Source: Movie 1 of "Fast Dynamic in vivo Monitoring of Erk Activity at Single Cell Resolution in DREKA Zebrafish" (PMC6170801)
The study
The authors adapt a kinase translocation reporter for Erk, a kinase of the MAPK pathway, to living zebrafish embryos, and test whether it can be used to follow Erk activity in single cells.

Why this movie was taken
It is part of the first tests of the reporter, in unwounded embryos with no drug treatment described. Wild-type embryos were injected with a plasmid carrying ERK-KTR-Clover under the ubiquitin promoter, so only some cells express it. The cells filmed are skin epithelial cells. Green is the mClover reporter: by design it sits mainly in the nucleus when Erk is inactive and mainly in the cytoplasm, sparing the nucleus, when Erk is active. Single panel; a white arrow marks one cell. Each frame is a maximum projection of a confocal z-stack (40x objective), about 3.5 min apart. The printed clock runs from 0 to about 48 min; the caption gives the age as about 48 to 54 hours post-fertilisation, longer than this clip. Scale bar 25 µm.

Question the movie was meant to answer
Where is the reporter within each skin cell, and does its location change or stay the same over time?

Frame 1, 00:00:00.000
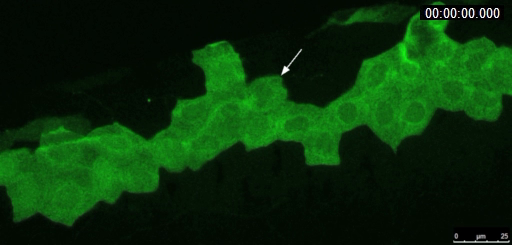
The skin at this age is a thin sheet of two cell layers, an outer periderm over basal keratinocytes (PMC6778804), tightly joined to each other. In such cells, growth factor receptors typically drive Ras, Raf and Mek to switch on Erk, which supports growth, survival and movement. ERK-KTR-Clover reads the final step: active Erk phosphorylates the reporter, which weakens its nuclear import and favours export, while phosphatases reverse this. Its location therefore tracks the balance between kinase and phosphatase over minutes, and the movie asks whether that balance drifts in undisturbed skin.

Plasmid inheritance was mosaic, so a connected band of polygonal cells expresses the reporter while its neighbours, presumably also skin, stay dark. In many of these cells the nucleus is a dimmer oval within brighter cytoplasm, clearest in the far group shown in the close-up, where several nuclei are 15 to 20% dimmer than their surroundings. The reporter is partly excluded there, so Erk is probably active at some basal level. Exclusion is weaker in the group at the opposite end of the band, where several nuclei barely differ from their cytoplasm, and the arrowed cell's nucleus is only modestly dim. No cell shows an obviously reporter-filled nucleus. Because the projection adds cytoplasm lying above and below each nucleus, true exclusion may be stronger than it looks. One frame cannot show whether these differences persist.

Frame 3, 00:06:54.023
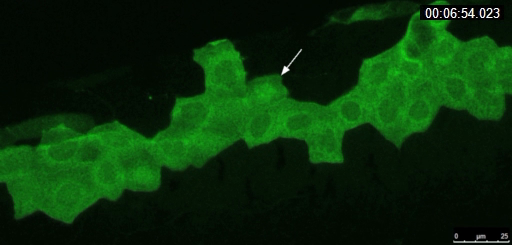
The skin cells are not holding Erk at one fixed level: within 7 minutes, neighbours shift in opposite directions. In the arrowed cell, the nucleus that was modestly dim blends into the cytoplasm by about 3.5 minutes, and by 7 minutes the same spot is about a third brighter than its surroundings. The nuclear signal rises by roughly 40% while the cytoplasm around it dims slightly, so the reporter has probably moved into the nucleus as Erk activity fell and phosphatases stripped its phosphates, restoring import. The tall cell beside it and the cell just below do the reverse, their nuclei emerging as distinct dim ovals, which suggests rising Erk activity.

The group at the opposite end changes too. A cell at its lower edge fills its nucleus by 7 minutes, while the nucleus next to it emerges as a dim oval. Most of the far group instead stays strongly excluded throughout.

Bleaching or changing expression would not reverse direction between adjacent cells. A small focus shift could sharpen some nuclei, and cytoplasm bunching over the arrowed nucleus could mimic import, so later frames must test both. What triggers these changes is not visible.

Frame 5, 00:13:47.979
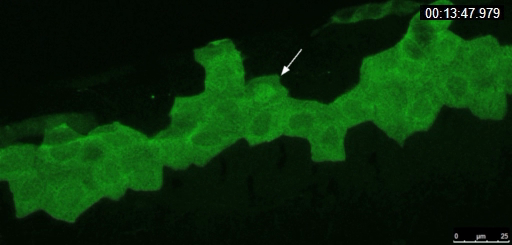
Erk activity is probably held low in the arrowed cell for about 7 minutes, while many neighbours relax from their earlier exclusion. The arrowed nucleus stays brighter than its cytoplasm throughout, most strongly near 10 minutes, when it is over 40% brighter, and a little less by 14. Import therefore outpaced export and may now be easing, although cytoplasm heaped over the nucleus is still not ruled out. The filled nucleus at the lower edge of the opposite group also peaks near 10 minutes but has blended by 14, so its Erk dip is already over.

The tall neighbour's dim nucleus blends into its cytoplasm by 10 minutes and is only faint at 14, so its apparent Erk rise was brief. In the far group, exclusion is lost mostly after 10 minutes: the sharp round nucleus at the start of the group fades, several beyond it blend, and one upper nucleus becomes slightly brighter than its cytoplasm. Along the lower edge near the middle of the band, a nucleus instead emerges dim by 14 minutes, and two adjacent cells in the narrow part weaken slightly, then regain clear nuclei.

These opposite changes favour cell-by-cell control over uniform bleaching. However, the skin has two layers, so a slight depth shift could reveal some nuclei while hiding others, and the group-wide fading is weaker evidence than the arrowed cell.

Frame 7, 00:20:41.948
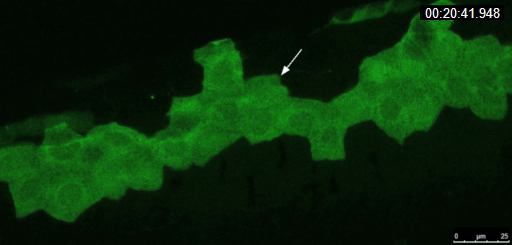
The arrowed cell reverses: its nucleus, brighter than the cytoplasm at 14 minutes, is a dim oval with a brighter surround by 17 minutes, then blends into the cytoplasm by 21. Erk probably switched back on, so the reporter was phosphorylated and exported, and then activity eased to an intermediate level. The nucleus had looked filled from 7 to 14 minutes, so the low Erk state was a dip of roughly 10 minutes. Because the dim oval appears where the bright patch was, that patch probably was the nucleus, though cytoplasm sliding off it could look similar.

Neighbours again differ. In the far group, two adjacent cells begin to fill their nuclei: one is about 30% brighter than its cytoplasm by 21 minutes and the other is just starting, which suggests falling Erk activity. A bright patch also forms in a cell near the base of the tall cell. The cell just below the arrowed one loses much of its nuclear contrast, and the elongated nucleus beside it fades. The tall cell's nucleus becomes faintly dim again, while one cell at the lower edge of the far group gains a clearer dim nucleus by 21 minutes. Cells therefore seem to fluctuate asynchronously without wounding, although depth shifts could still explain the fainter changes.

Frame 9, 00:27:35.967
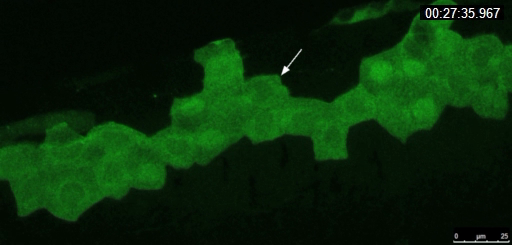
Several skin cells now let Erk fall well below its earlier level. In the far group, the adjacent pair that had begun to fill has clearly bright nuclei by 24 minutes, and these sharpen into compact ovals some 35 to 45% brighter than their cytoplasm by 27.5 minutes; a third cell nearby follows, mainly in the later step. The cell at the lower edge of the opposite group, which had filled near 7 to 10 minutes and emptied by 14, fills again by 24, so one cell can repeat the cycle. A cell along the lower edge near the middle of the band fills more faintly, and the bright patch near the base of the tall cell persists. In the far-group cells, the nuclear size and shape of the signal make reporter import more convincing than heaped cytoplasm. Phosphatases are probably outpacing Erk there, and the adjacent pair may share a drop in local growth-factor signal, though this is a guess.

The arrowed cell goes the other way: its nucleus is clearly dim at 24 minutes and remains dim, more weakly, at 27.5, so the intermediate state in the last note was brief. Another far-group cell also gains a dim nucleus, while the tall cell's blends away. Opposite changes in neighbouring cells again argue against uniform bleaching.

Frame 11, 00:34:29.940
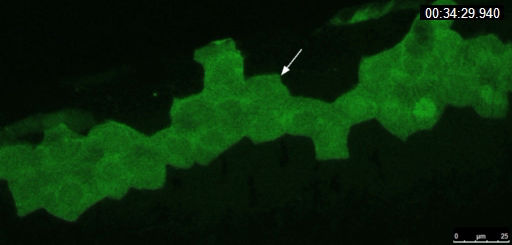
Erk appears to switch back on in several cells that had just let it fall, while others continue downward. In the adjacent far-group pair, one nucleus weakens by 31 minutes while its partner stays bright, and by 34.5 both bright ovals are gone, leaving nuclei slightly dimmer than their cytoplasm. In that one step each nucleus loses over a quarter of its signal while the cytoplasm around it brightens slightly, as phosphorylation and export would predict and bleaching or degradation would not.

Filled nuclei elsewhere empty one step earlier, by 31 minutes: the lower-edge cell of the opposite group, whose nucleus turns dim and then blends, and both bright cells near the middle of the band. These three lie within about 40 µm, so a shared signal is possible, though a depth shift could also contribute.

The third far-group cell instead concentrates reporter into an increasingly sharp nucleus, about 50% brighter than its cytoplasm, so its low Erk state continues. A nucleus near the far edge also brightens, as does, more faintly, the one in the neck leading to this group, and one higher in the group begins to. The arrowed nucleus stays dim at 31 but nearly blends by 34.5, suggesting easing Erk activity.

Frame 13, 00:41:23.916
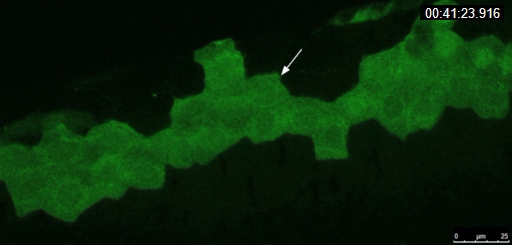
Low Erk activity is again short-lived in individual skin cells, and it now appears in different ones. In the far group, the cell with the sharpest reporter-filled nucleus empties it within one 3.5-minute step, leaving a faint dim oval by 38 minutes that largely blends by 41. The nucleus loses about a third of its signal while its cytoplasm brightens slightly, which supports export, and its low Erk state had lasted roughly 10 minutes. The neighbour beside it also gains a dim nucleus and keeps it. The bright nucleus near the far edge lasts to 38 minutes and has blended by 41, so recovery is again staggered. Meanwhile, two cells higher in this group fill their nuclei, one already visibly at 38 minutes and compact by 41, as does another at the far edge, suggesting falling Erk activity. The neck nucleus stays bright throughout.

The arrowed nucleus is clearly dim at 38 minutes, so its easing was brief, but it has nearly blended again by 41. The cell below it shows a dim nucleus too, and the cell hanging below the narrow part, blended at 38 minutes, has a clear one by 41. Filling and emptying within one group are hard to explain by bleaching, though depth shifts may affect the fainter ovals.

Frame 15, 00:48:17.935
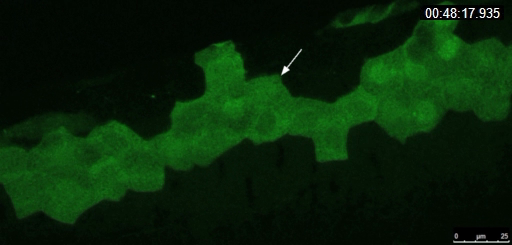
Erk activity falls in several far-group cells while recovering in others, so the skin ends the clip still fluctuating. Of the two higher cells that were filling their nuclei, one sharpens into a compact bright oval by 45 minutes and holds it. The other stays filled at 45 but has mostly emptied by 48, as has a nucleus at the far edge. Three other cells begin to brighten by 45 minutes and have bright nuclei by 48: the adjacent pair that emptied by 34.5 minutes, still side by side, and the lower cell that emptied by 38. Each has therefore filled a second time.

The neck cell instead goes from bright to clearly dim by 45 minutes, then weakens, suggesting a brief Erk rise. The arrowed nucleus is blended or slightly brighter than its cytoplasm, while the cell below it gains a sharp dim nucleus by 48 and the cell beside that one a bright patch where its dim nucleus had been. Reporter location therefore changes repeatedly in unwounded skin, asynchronously between neighbours. The trigger remains unseen. In the opposite group the last outlines blur together, so depth shifts could explain the fainter fading there.

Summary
Skin cells use Erk to pass growth-factor signals on to programmes for growth, survival and movement. Active Erk phosphorylates the reporter and drives it out of the nucleus, and phosphatases let it return. At 0 min many nuclei are dim, so basal Erk is probably partly active. The arrowed cell fills its nucleus by 7 min, holds it to about 14, reverses by 17, then alternates between dim and blended until 48. A cell at the lower edge of the opposite group fills at 7 to 10 min, empties by 14, fills again at 24 to 27.5 and empties by 31. In the far group, two adjacent cells begin to fill by about 21 min and are brightest at 27.5; a third follows. The pair empties by 34.5 and the third cell by 38, and all three are bright again at 48. Erk thus seems to dip for roughly 7 to 15 min and recover, often out of step between neighbours, while the sheet keeps nearly the same outline.

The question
The reporter is mostly cytoplasmic or evenly spread, with brief nuclear accumulation in some cells, and its location changes over time. The movie answers this clearly for the strongest cases: the far-group nuclei bright at 27.5 min, the pair emptied at 34.5, and the same nuclei bright at 48. When they empty, nuclear signal drops by over a quarter while the cytoplasm brightens slightly, although the whole band bleaches steadily by about a quarter over the clip. The arrowed cell also supports it (dim at 0, over 40% brighter than its cytoplasm at 10, dim at 17). For many faint or blended nuclei the answer is only partial, because there is no nuclear marker, the projection adds overlying cytoplasm, and depth may shift. Nor does the movie prove that Erk causes each change, since it contains no inhibitor. In a companion movie of the same study, skin cells given the Mek inhibitor trametinib start with dim nuclei and hold filled ones from about 45 to 68 min, so filling is what lost Erk activity looks like here.

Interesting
Several cells fill their nuclei twice, with peaks from about 14 to at least 20 min apart. I am fairly sure of the repeats, but the intervals differ and two events do not make a rhythm. In mouse epidermis, Erk activation spreads from cell to cell and lasts about 47 min per cell (PMC4337632); the dips here are shorter and show no obvious wave. Longer, faster imaging with a nuclear marker would test it, along with correlation between neighbours.

Sharp nuclear filling is commoner in the far group (about seven cells) than in the opposite group (one clear case). Local growth-factor supply, tension or cell layer could differ. Confidence is low with one embryo; layer-specific markers and more embryos would help.

Emptying can finish within one 3.5-min step (third far-group cell, 34.5 to 38 min), suggesting that Erk switches on abruptly. I am fairly sure of the speed, less of the cause. Unmodified Erk-KTR also responds to Cdk1 in early zebrafish embryos, where Erk itself drops just before mitosis (PMC7615346). No cell is seen to divide here, so mitosis is an unlikely explanation. Faster imaging with Mek inhibition and a phosphorylation-site mutant would separate these.

